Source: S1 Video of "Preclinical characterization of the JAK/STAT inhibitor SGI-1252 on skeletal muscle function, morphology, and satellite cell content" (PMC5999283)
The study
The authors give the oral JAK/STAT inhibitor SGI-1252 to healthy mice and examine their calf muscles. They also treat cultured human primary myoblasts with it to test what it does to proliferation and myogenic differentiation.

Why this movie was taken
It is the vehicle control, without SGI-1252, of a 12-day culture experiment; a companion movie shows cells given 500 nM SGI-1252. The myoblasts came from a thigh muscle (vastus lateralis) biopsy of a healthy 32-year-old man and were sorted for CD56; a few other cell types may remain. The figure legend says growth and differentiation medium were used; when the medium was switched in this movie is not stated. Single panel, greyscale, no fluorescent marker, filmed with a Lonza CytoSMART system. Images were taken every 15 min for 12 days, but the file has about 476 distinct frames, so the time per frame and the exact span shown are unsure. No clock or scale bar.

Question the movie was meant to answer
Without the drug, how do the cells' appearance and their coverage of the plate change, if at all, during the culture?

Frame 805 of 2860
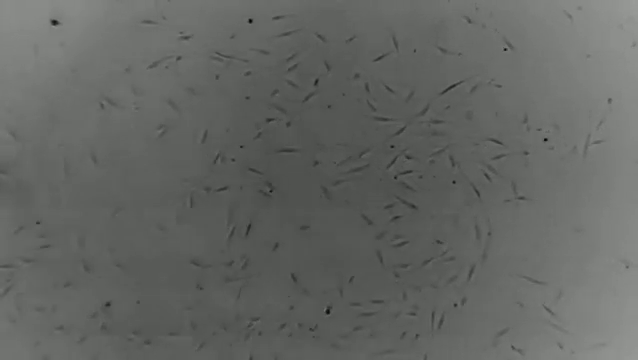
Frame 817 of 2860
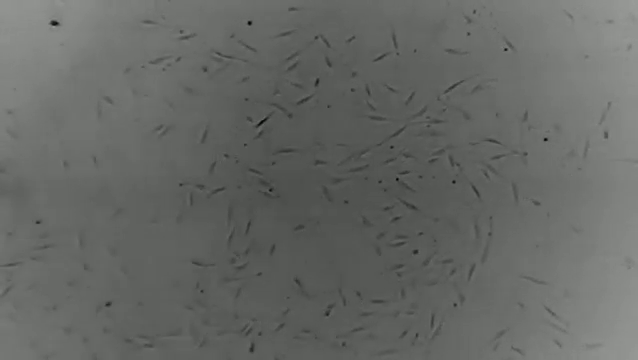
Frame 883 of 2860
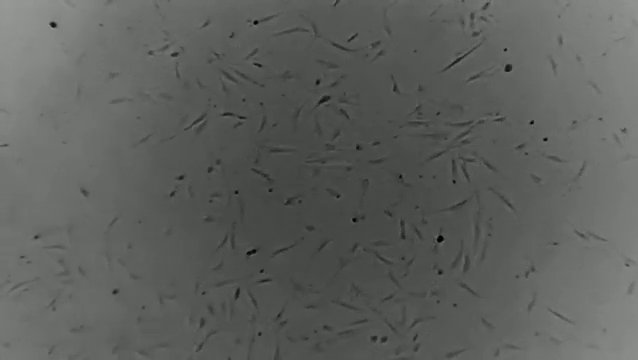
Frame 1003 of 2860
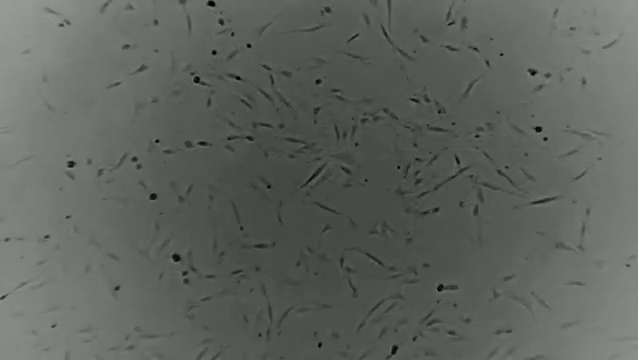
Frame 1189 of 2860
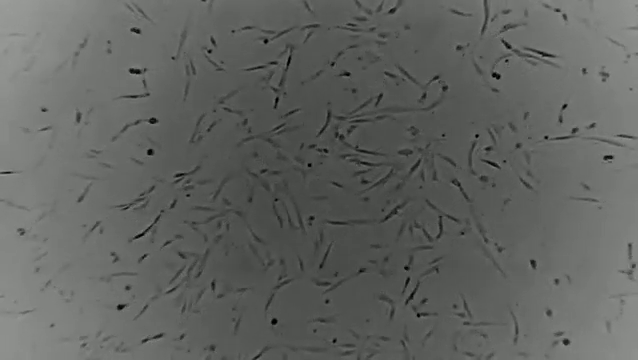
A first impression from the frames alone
Division bursts recur about 690 frames apart, each a similar lag after handling. The notes place division peaks near 1050-1080 and 1730-1780, about 265-300 frames after view jumps near 791 and 1451. A third jump near 2149 is followed, at a similar lag, by a field richer in dense balls (2449-2509), though more of those balls persist. The first followed divisions (about 280-367) also lie roughly one such interval before the first peak. Two readings compete: fresh growth factors push waiting G1/G0 cells into the cycle together, or seeding left a weakly synchronous population whose generations show as waves. If the file really spans 12 days, the lag is a little over a day, plausible for growth-factor-driven entry into mitosis. If each distinct image is 15 min, the peak spacing is a little over a day, plausible for one cell cycle. The unsure time scale decides which reading fits. The lack of a clear peak after the smaller jump near 1195 suggests not every handling event is a stimulus.

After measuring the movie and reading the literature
Muscle cells divided in waves after two jumps
In one untreated well, division of human muscle precursor cells was low and then surged about 25 hours after two of four jumps in the view, the second of which matches the published switch to low-serum "differentiation" medium; why it surged was not tested.

What speaks against the general claim comes first. Only 2 of the 4 view jumps are followed by a division burst about 25 h later, and the companion culture, untreated until 144 h, jumps at 72 h and shows none. No medium log, shifted feed or cell marker is available. The claim is therefore limited to two waves in one well.

Those two waves are there. Transient dark balls, normalised to cell number, peak at file frames 1041 (95% 1026-1051) and 1696 (1686-1711). I scored 75 events with their origin hidden. Clear doublets appeared in 10 of 15 in burst 1, 11 of 15 in the trough between, and 7 of 15 in burst 2. Burst 2 is thus less pure than the raw counts imply, but the corrected rates still stand 11.8 (6.0-23.1) and 4.9 (2.2-10.5) times above the trough. The claimed third burst does not: 5 of 15 were clear divisions and the corrected rate is 1.2 (0.4-4.2) times that before it.

The time scale can be settled. Image correlations fit 2.5 frames per source image, or 286 h in all, and the 1441-1451 jump falls at 144-145 h, where Fig 6C marks the switch to differentiation medium. Ten frames are one hour. Both peaks lie about 25 h after a jump and 66 h apart, too long for one cell cycle and not "a little over a day".

The second stimulus was therefore nominally a fall from 20% FBS to 2% horse serum, not a growth-factor boost. Division had slowed 14 h before that jump, at about 500 cells, and the well later held more. Release from used medium is the best guess (about 55%), but cause and arrest state are untested. The parts are known: 2% horse serum keeps human myoblasts cycling (PMC5798781) and arrested human myoblasts need about a day to reach peak DNA-synthesis labelling (PMC3662676).

For the source paper, which reads coverage as myogenic progression, the division wave overlaps the start of the control rise in Fig 6C. Cell number rose by 60-94% from frame 1500 to 2121 depending on settings, but 22-28% was added after frame 1801, when few true divisions are seen. Division explains part of the climb; how much is open. In the treated well, rounded cells fill the field from frame 1446, so missing division cannot be separated from damage.

Logged feeds at shifted times in replicate wells, with EdU and MyoD/desmin staining 15-30 h after the switch, would decide.

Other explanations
(1) Seeding synchrony / cell generations (10%): 66 h spacing is too long for one cycle of growing myoblasts and not "a little over a day"; divisions were spread over 351-650; S2 lacks it. 
(2) Handling, cooling or pH as the trigger (15%): lag fits, but division was low from 1301, 14 h before the 1446 jump, so handling did not cause that pause. It could have released it. 
(3) Two chance fluctuations or other unlogged events in one well (10%): only 2 of 4 jumps; cannot be excluded with one well. 
(4) Focus, contrast or classification artefact (10%; lower for burst 2 than for the size of burst 1): corrected burst 2/trough still 4.9 (2.2-10.5), trough frames are sharp. 
(5) Death or debris balls: 8/15 burst-2 events showed no clear doublet (2 ambiguous), so they inflate the raw count; they do not remove the wave. Persistent balls explain the "third burst". 
(6) Contaminating fibroblasts dividing in low serum: not excluded without MyoD/desmin.

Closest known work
Nearest: PMC5798781 (opened): primary human myoblasts in 2% horse serum keep high BrdU and Ki67 mRNA (2.5-8-fold above other conditions). Same cell kind and serum; no time-lapse, no stalled state first, no wave. PMC3662676 (opened): human myoblasts arrested in suspension re-enter synchronously, few BrdU+ at 12 h, peak at 32 h; same kind of lag, different arrest, 10% FBS. PMC13669106 (passages opened): time-lapse of immortalised human myoblasts after the switch, p53 and fusion; no division wave in what I read. PMC10213241 (abstract only): C2C12 lose proliferation in reduced serum. PMC3063215, PMC6862063 (abstract only): JAK/STAT in human myoblasts. Left as new: a single-well time course of a stall followed by a division wave 25 h after the switch.

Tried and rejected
All round dark objects: dominated late by persistent balls. Loose transient tracks: many false events. One image = 6 file frames (476 images): rejected by the correlation pattern and Fig 6C. Third burst at 2351-2501: rejected. Rise 7 h after 215 h: p=0.06, not claimed. S2 after 1446 as a drug test: unusable. Agreement between summed events and cell gain, used in my first draft: withdrawn, because only 7/15 (burst 2) and 4/15 (later) events are clear divisions. "Two thirds more cells through division": withdrawn, as the gain depends on settings (+60 to +94%) and part falls after the wave. A check returned nothing.

